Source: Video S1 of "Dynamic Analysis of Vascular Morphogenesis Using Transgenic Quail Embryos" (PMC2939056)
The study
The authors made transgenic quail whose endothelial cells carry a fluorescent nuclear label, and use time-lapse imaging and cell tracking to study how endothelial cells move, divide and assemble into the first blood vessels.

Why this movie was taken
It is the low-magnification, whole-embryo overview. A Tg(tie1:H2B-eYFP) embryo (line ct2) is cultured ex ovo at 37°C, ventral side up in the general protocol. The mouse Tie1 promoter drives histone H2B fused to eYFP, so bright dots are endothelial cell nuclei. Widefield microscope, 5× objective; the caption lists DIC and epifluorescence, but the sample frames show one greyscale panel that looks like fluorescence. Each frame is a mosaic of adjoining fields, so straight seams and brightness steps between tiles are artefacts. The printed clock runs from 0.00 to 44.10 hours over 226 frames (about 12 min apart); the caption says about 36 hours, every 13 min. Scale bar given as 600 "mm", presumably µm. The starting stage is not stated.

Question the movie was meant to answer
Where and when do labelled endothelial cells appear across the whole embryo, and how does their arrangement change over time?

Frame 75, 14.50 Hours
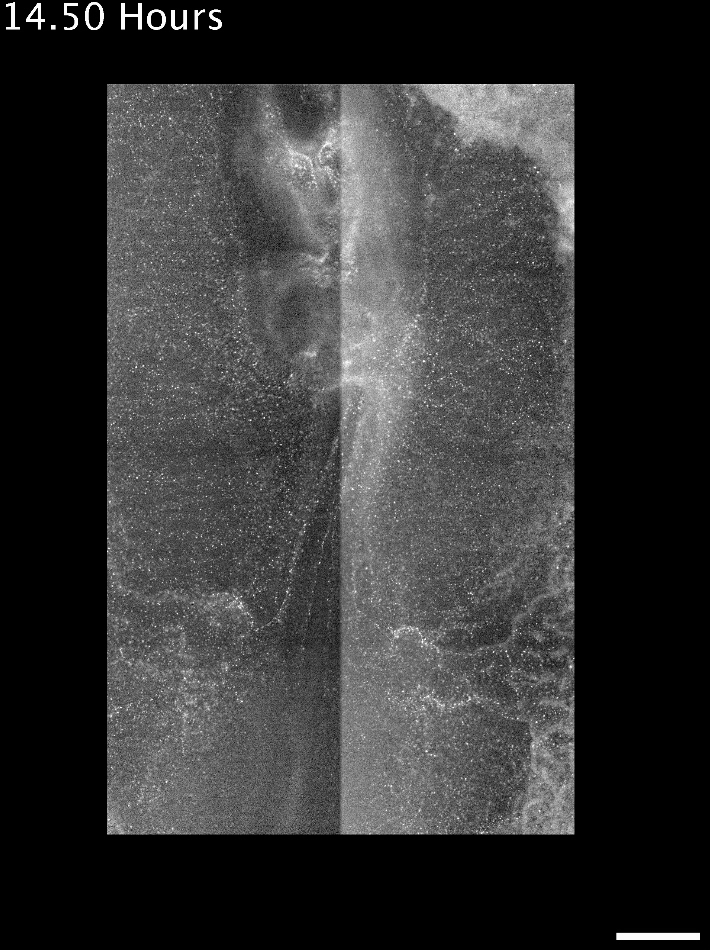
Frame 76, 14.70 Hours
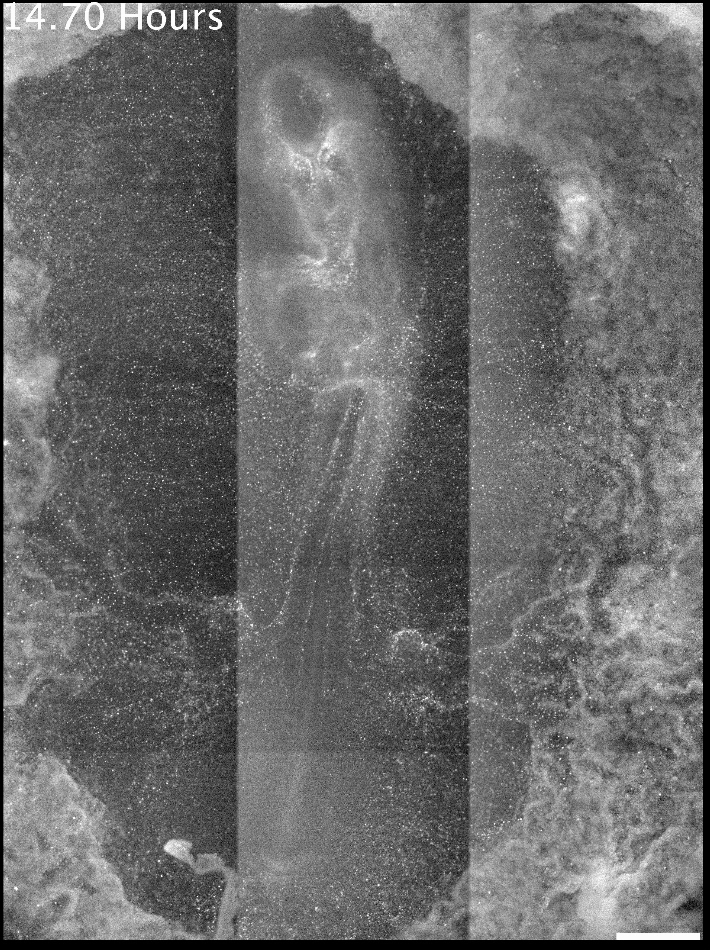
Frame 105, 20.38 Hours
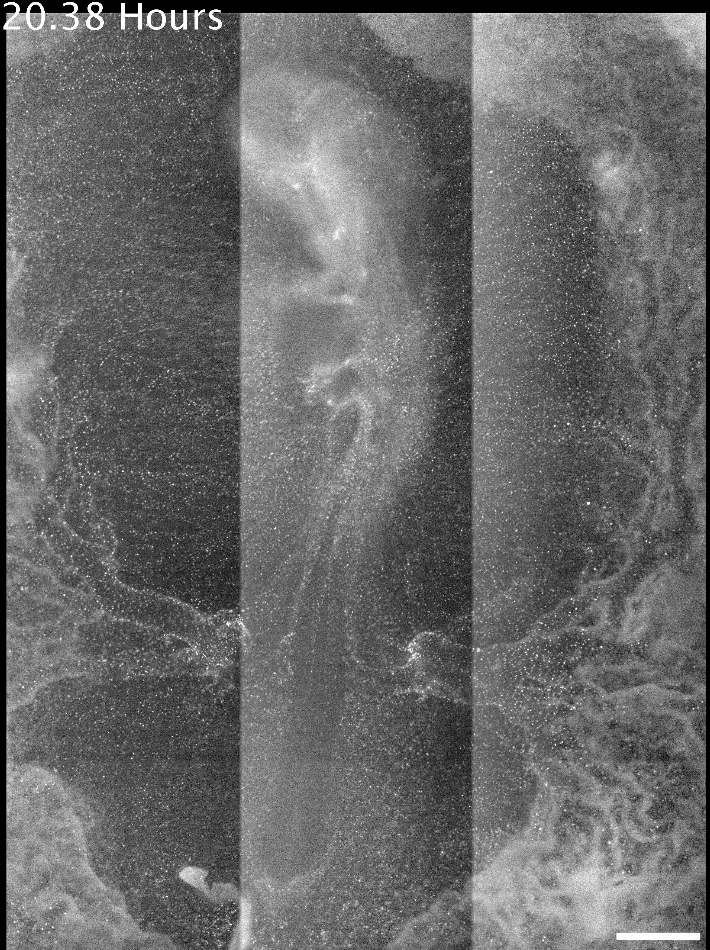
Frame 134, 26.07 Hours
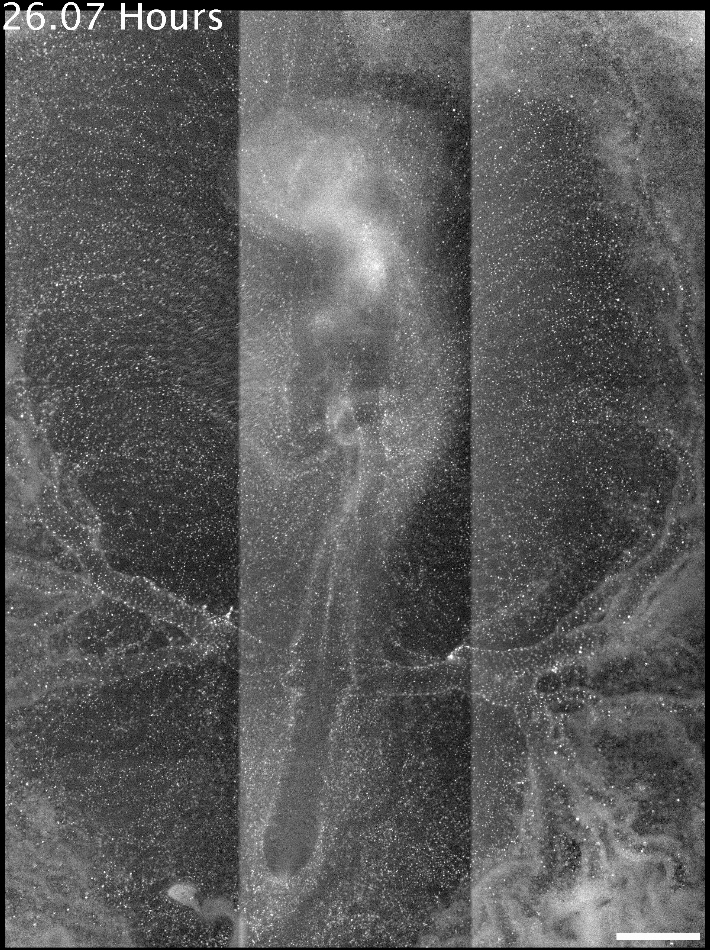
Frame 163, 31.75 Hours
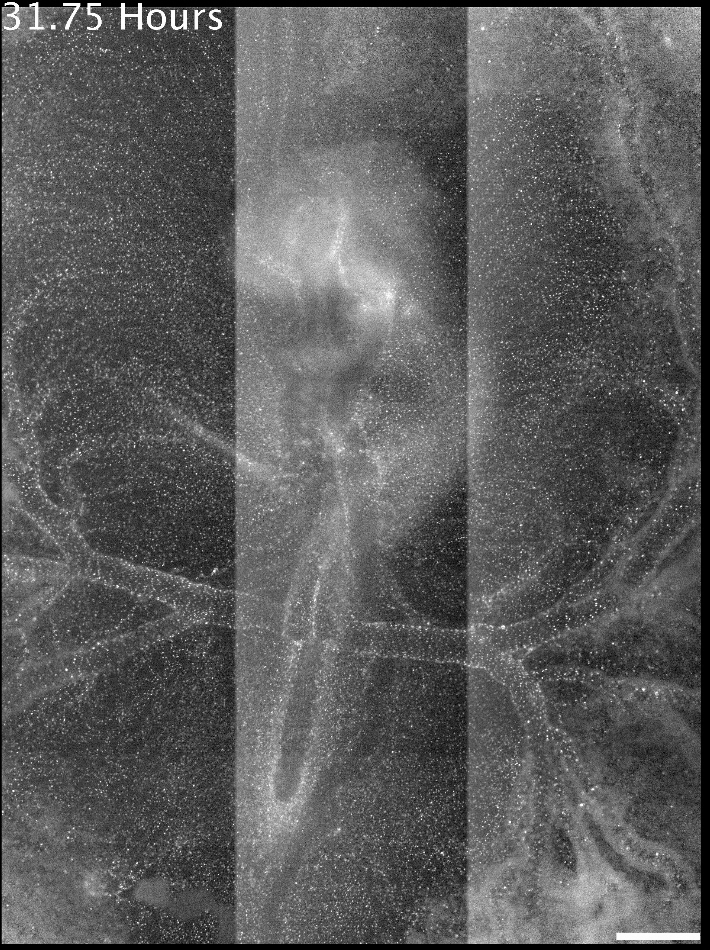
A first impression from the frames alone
The vitelline artery roots seem to be sited very early, by a compact arched cluster of nuclei on each flank. Seen: by about 11-14 h, bright arched clusters condense on both flanks at nearly the same axial level. At that time the lateral tissue holds only scattered nuclei or loose tracts. The later trunks develop through these clusters, which remain recognisable at the trunk roots until about 28-31 h, when they are absorbed into straight walls. Known: large vitelline vessels are usually described as selected from a plexus by blood flow. Inference: the root position may be set by local endothelial convergence or an axial cue before strong flow, with flow then enlarging a prefigured route. The movie does not show when the heart starts beating.

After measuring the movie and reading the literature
Right vessel-wall arch slides away from artery root
In one quail embryo, bright arches of vessel-lining cells form on both sides where the arteries to the yolk will run, but on the right side the arch later shifts about 0.4 mm outward and does not stay at the point where the artery joins the aorta; on the left no clear shift was seen.

What cannot be tested comes first: the film has no brightfield, no flow-free control and no second embryo at this stage. Heartbeat and flow could not be dated, and 0 of 5 other opened movies shows the root. So the idea that the artery roots are sited before flow is neither supported nor refuted.

The vitelline arteries carry blood from the paired aortae to the yolk sac. The first reader proposed that their roots are marked early by an arched cluster of endothelial nuclei on each flank. The arches are real on 2 of 2 flanks. They emerge by about 11-13 h, rise above background and lie away from tile seams when they form.

The surroundings are more organised than described. By 12-14 h continuous wall-like lines already run outward to the area opaca. On the right, a second condensation lies about 65 px (about 470 um) caudally. The arch looks like the inner lip of the anterior wall of a broad tract, and the later trunk runs between the two margins.

The main correction concerns position. On the right, the cluster moves from x=399 to x=459 between frames 76 and 141, about 430 um outward, while the aortic wall moves 7-10 px the other way. A trunk segment appears between cluster and aorta, with two clear walls by frame 146, and the cluster finishes at the first fork. On the left, by eye, the cluster shifts little and shrinks to a small spur. The shift is therefore 1 of 2 flanks.

Some measurements weaken a wall-remodelling reading. Plexus anterior to the right cluster moves outward 16-25 px, and one lateral patch 34-42 px; another lateral patch moves 5-19 px inward. Tissue transport may explain much of the shift.

A rounded heart is visible by about 11 h. The paper describes rudimentary circulation in the early plexus, and a later paper on this line puts flow onset at HH10. From heart shape compared with Video S2 I infer that the arches form around that time.

The paper reports vitelline arteries forming by self-assembly and fusion, and none of its five figures shows the arch. The nearest other paper, PMC3667859, has a close-up movie of right vitelline artery formation that may show it. What is left is a small new detail of a known process. A useful test is to track the arch with brightfield, with and without heartbeat.

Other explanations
1. Flow-independent siting by local convergence or an axial cue (first reader). For: the band is recognisable at 11-14 h, before the trunk is straight. Against: the right cluster does not stay at the root. Untested: no flow-free control. The paper says tubes already conduct rudimentary circulation around HH9, the sister paper puts heartbeat and flow onset at HH10, and a rounded heart is visible by about 11 h. About 15%, as far as it can be judged.
2. Flow selects and enlarges the channel. For: two-walled tract, merging margins, likely timing. Against: no heartbeat or flow is visible and my measures gave no onset. Compatible with the best explanation; cause cannot be told.
3. Transport by tissue movement or the lateral body fold. For: anterior plexus +16 to +25 px and one lateral patch +34 to +42 px in the same direction. Against: the other lateral patch -5 to -19, caudal tissue -8 to -9, aortic wall -7 to -10; the cluster outruns anterior plexus by about 20-33 px. Partial contribution likely; sole cause about 20%.
4. Blood-forming or endothelial aggregates at the artery. For: brightness, a left external spur at frames 134-150; aggregates are known in this line. Against: arched and continuous with the wall from the start; no marker. About 10%.
5. Seam or display artefact: rejected for the right, and for the left before frame 76.

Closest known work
PMC2939056 (source, opened): nearest for the process. Same coalescence of vitelline arteries and joining to the aortae. Left as new: the visible arches and the outward shift of the right one.
PMC3667859 (opened, selected passages): nearest other paper. Same quail line; flow begins at HH10; Movie S3 has a close-up of right vitelline artery morphogenesis with nuclei and clusters; aggregates disperse with flow. Focus is on circulating cells. I could not view that movie, and it may show the same arch.
PMC11137303 (opened, selected passages): mouse and human review; plexus forms before haemodynamic force and is remodelled by flow; no quail root arch in what I read. Cites le Noble 2004 (chick yolk sac flow), not opened.
PMC7478591 (abstract only): live quail yolk sac remodelling with flow measurement; no root arch in the abstract.
PMC4138559, PMC13095662 (abstracts only): mouse yolk sac remodelling; blood-forming endothelium in vitelline arteries.

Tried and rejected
Automatic tracking of the left cluster after frame 76 drifted away from the cluster at the tile seam; values discarded. Right tracker after about frame 141 left the cluster at the other seam; not used. Heartbeat from fluctuation maps: tile noise and area opaca dominate, no conclusion. Flow from frame-to-frame correlation: rose with brightening, no onset, no positive control, no conclusion. Lateral tissue displacement on the right: patches disagree, one nearly matching the cluster, so tissue transport is not excluded. Wall-peak test missed walls at frames 86, 90, 114 and 118. Repeat in S2-S6: root or stage not covered. Searches on vitelline position returned mostly irrelevant papers, so absence in print is weakly tested.

